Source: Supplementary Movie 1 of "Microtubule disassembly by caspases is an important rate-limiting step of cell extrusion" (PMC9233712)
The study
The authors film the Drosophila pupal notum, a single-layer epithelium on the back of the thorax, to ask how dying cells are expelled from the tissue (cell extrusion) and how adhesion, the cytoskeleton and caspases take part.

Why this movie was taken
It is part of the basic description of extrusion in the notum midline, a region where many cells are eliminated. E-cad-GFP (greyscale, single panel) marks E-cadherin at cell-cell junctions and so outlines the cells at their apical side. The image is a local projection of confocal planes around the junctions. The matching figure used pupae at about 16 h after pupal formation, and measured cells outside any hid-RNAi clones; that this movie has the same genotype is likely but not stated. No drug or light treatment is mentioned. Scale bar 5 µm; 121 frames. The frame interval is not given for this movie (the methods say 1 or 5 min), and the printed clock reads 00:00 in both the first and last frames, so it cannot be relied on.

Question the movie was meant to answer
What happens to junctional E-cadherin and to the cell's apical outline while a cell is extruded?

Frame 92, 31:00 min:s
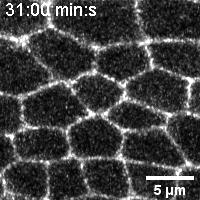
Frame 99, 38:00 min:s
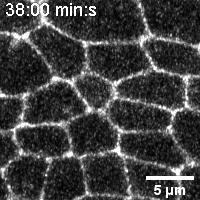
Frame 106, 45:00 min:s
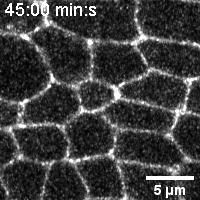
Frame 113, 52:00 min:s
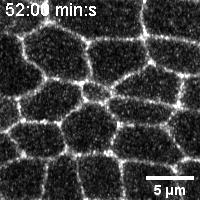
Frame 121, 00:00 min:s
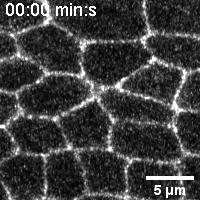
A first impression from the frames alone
Non-junctional E-cadherin signal rises inside the closing cell before its outline breaks down. Seen: the central cell's interior looks brighter than its neighbours' from about 96–99 min. It stays so while the outline is still clear, then approaches the brightness of the upper border by 113–116 min. Inference: E-cadherin may be internalised or spread over the apical membrane as junctions shorten, so the molecule is relocated rather than lost. Apical membrane crowding, tilted lateral membrane in the projection, or cytoplasmic concentration could look the same. If the rise precedes the terminal collapse, it could be an early mark of commitment.

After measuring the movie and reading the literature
Dying cell's centre brightens as its top shrinks
In 4 of 5 dying fly skin cells measured, faint adhesion-protein signal inside the cell's outline grew before the outline closed, but in the one cell that could be timed it started together with the shrinkage, and existing signal being packed into a smaller area may explain much of it.

What could not be tested comes first. The movie is a projection with one marker, so it cannot separate E-cadherin on the apical membrane from E-cadherin inside the cell or on tilted side walls. The proposed early mark of commitment was tested and is not supported.

What is seen: the central cell brightens inside a still clear outline. More than 0.8 um from any junction its signal rises from 33 in frames 71-80 to 44 in frames 91-100 and 49 in frames 101-110, against a median of 30-36 in other cells. Blur from junctions is gone by about 13 pixels, and the cell's inradius was 15-17 pixels at frames 95-107. Later brightness near the border level is partly blur. Bleaching and splicing are excluded. Two living neighbours also reached about 40, so the rise stands out only from about frame 93.

A rise before closure appears in 4 of 5 extrusions measured: both in this movie, Movie 9 and Movie 10. Movie 11 is unclear. A rise from the start of constriction appears in only 1 of 5. In Movies 9 and 10 the interior first fell as the apex shrank.

In the central cell the interior bends upward at frame 87 (81-93) and area downward at 86 (79-93), so no lead is detectable. Junctional total falls from about 104,000 to 63,000 while interior total stays near 8,000-13,000 before dropping, so the lost junctional signal does not gather in this slab. Concentration in a smaller apex is my preferred inference, at about 50%. It explains 71% of the variance but underpredicts frames 93-110, and it does not explain the early fall in Movies 9 and 10. A living cell of similar area was dimmer, 36 against 44, but that is one cell against one. An addition specific to dying cells remains possible.

The paper reports rising junctional E-cadherin (Fig. 1d). Its radial map of 24 cells with E-cad-tdTomato shows a dark centre until roughly the last ten minutes (Fig. 3h). That already plots the late rise and argues against a general early one. E-cad-GFP is quenched at low pH, so the two tags may report different pools. Cytoplasmic E-cadherin in apoptotic fly embryos is known (PMC2657781). What is left as new is small: a diffuse, somewhat earlier E-cad-GFP rise in 2 cells of one movie.

Deciding test: interior signal against area, by depth, with a neutral membrane marker, in dying and equally small living cells.

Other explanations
1. E-cad internalised or released in the dying cell (about 20%). For: excess over the one area-matched cell; step near frames 92-95; embryo precedent (PMC2657781). Against: no interior gain matching junctional loss; no new spots; averaged E-cad-tdTomato, which accumulates in endosomes according to the authors, shows a dark centre until roughly the last 10 min. Untested: endosome marker, dynamin block.
2. Tilted lateral membrane or plane shift in the projection (about 23%). For: maximum projection of 3 planes; narrowing apical stalk in the authors' 3D view. Against: diffuse veil, not a graded rim. Jupiter and EB1 fall in the same cells, but both are depleted biologically, so this is weak. Untested: z-stack.
3. Junction blur alone: under 3% before frame 108, likely part of the signal after about 110.
4. Bleaching, gain or display artefact (under 2%): frame-wide brightness steady.
5. Early mark that precedes constriction (about 3%): hinge times coincide in the one cell timed, and interior signal falls first in Movies 9 and 10.

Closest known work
Nearest: PMC9233712 (source, opened). Same tissue and event; Fig. 3h already shows E-cad reaching the centre at closure. Left as new: an earlier, diffuse E-cad-GFP rise in the interior, with the outline intact, in 2 cells of one movie.
PMC2657781 (opened, passages): in DIAP1-mutant fly embryos DE-cadherin is strongly reduced and found mainly in the cytoplasm late in apoptosis, and caspase-resistant Armadillo delays this. Same: non-junctional E-cad in dying epithelial cells. Differs: fixed embryos, mass apoptosis, junctional loss; here junctional concentration is kept.
PMC11472926 (opened, one passage): in abdominal larval cells, reduced endocytosis promotes cortical actomyosin and lower junctional E-cad. Differs: opposite direction for endocytosis, another tissue.
PMC6291457 (abstract only): junction length in contracting amnioserosa depends on endocytic machinery; no interior rise mentioned.

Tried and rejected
- Area-matched controls below 11 um2 in a check: invalid, mostly cell 11 while split by segmentation. From frame 15 on no control remains below 11 um2, so cell 25 is the only useful small non-dying control; no equally small recovering cell was found.
- Interior rise as a leading marker: not supported in the 1 cell timed; 0 of 3 other movies show it.
- Wholesale move of junctional signal into the interior: not seen in the projected slab.
- Vesicle accumulation: no persistent spots.
- Jupiter and EB1 as neutral markers: set aside, both depleted in dying cells.
- Simple concentration as a complete account: rejected for frames 93-110 and for early constriction in Movies 9 and 10.
- Movie 11 as a clean repeat: cell too thin.

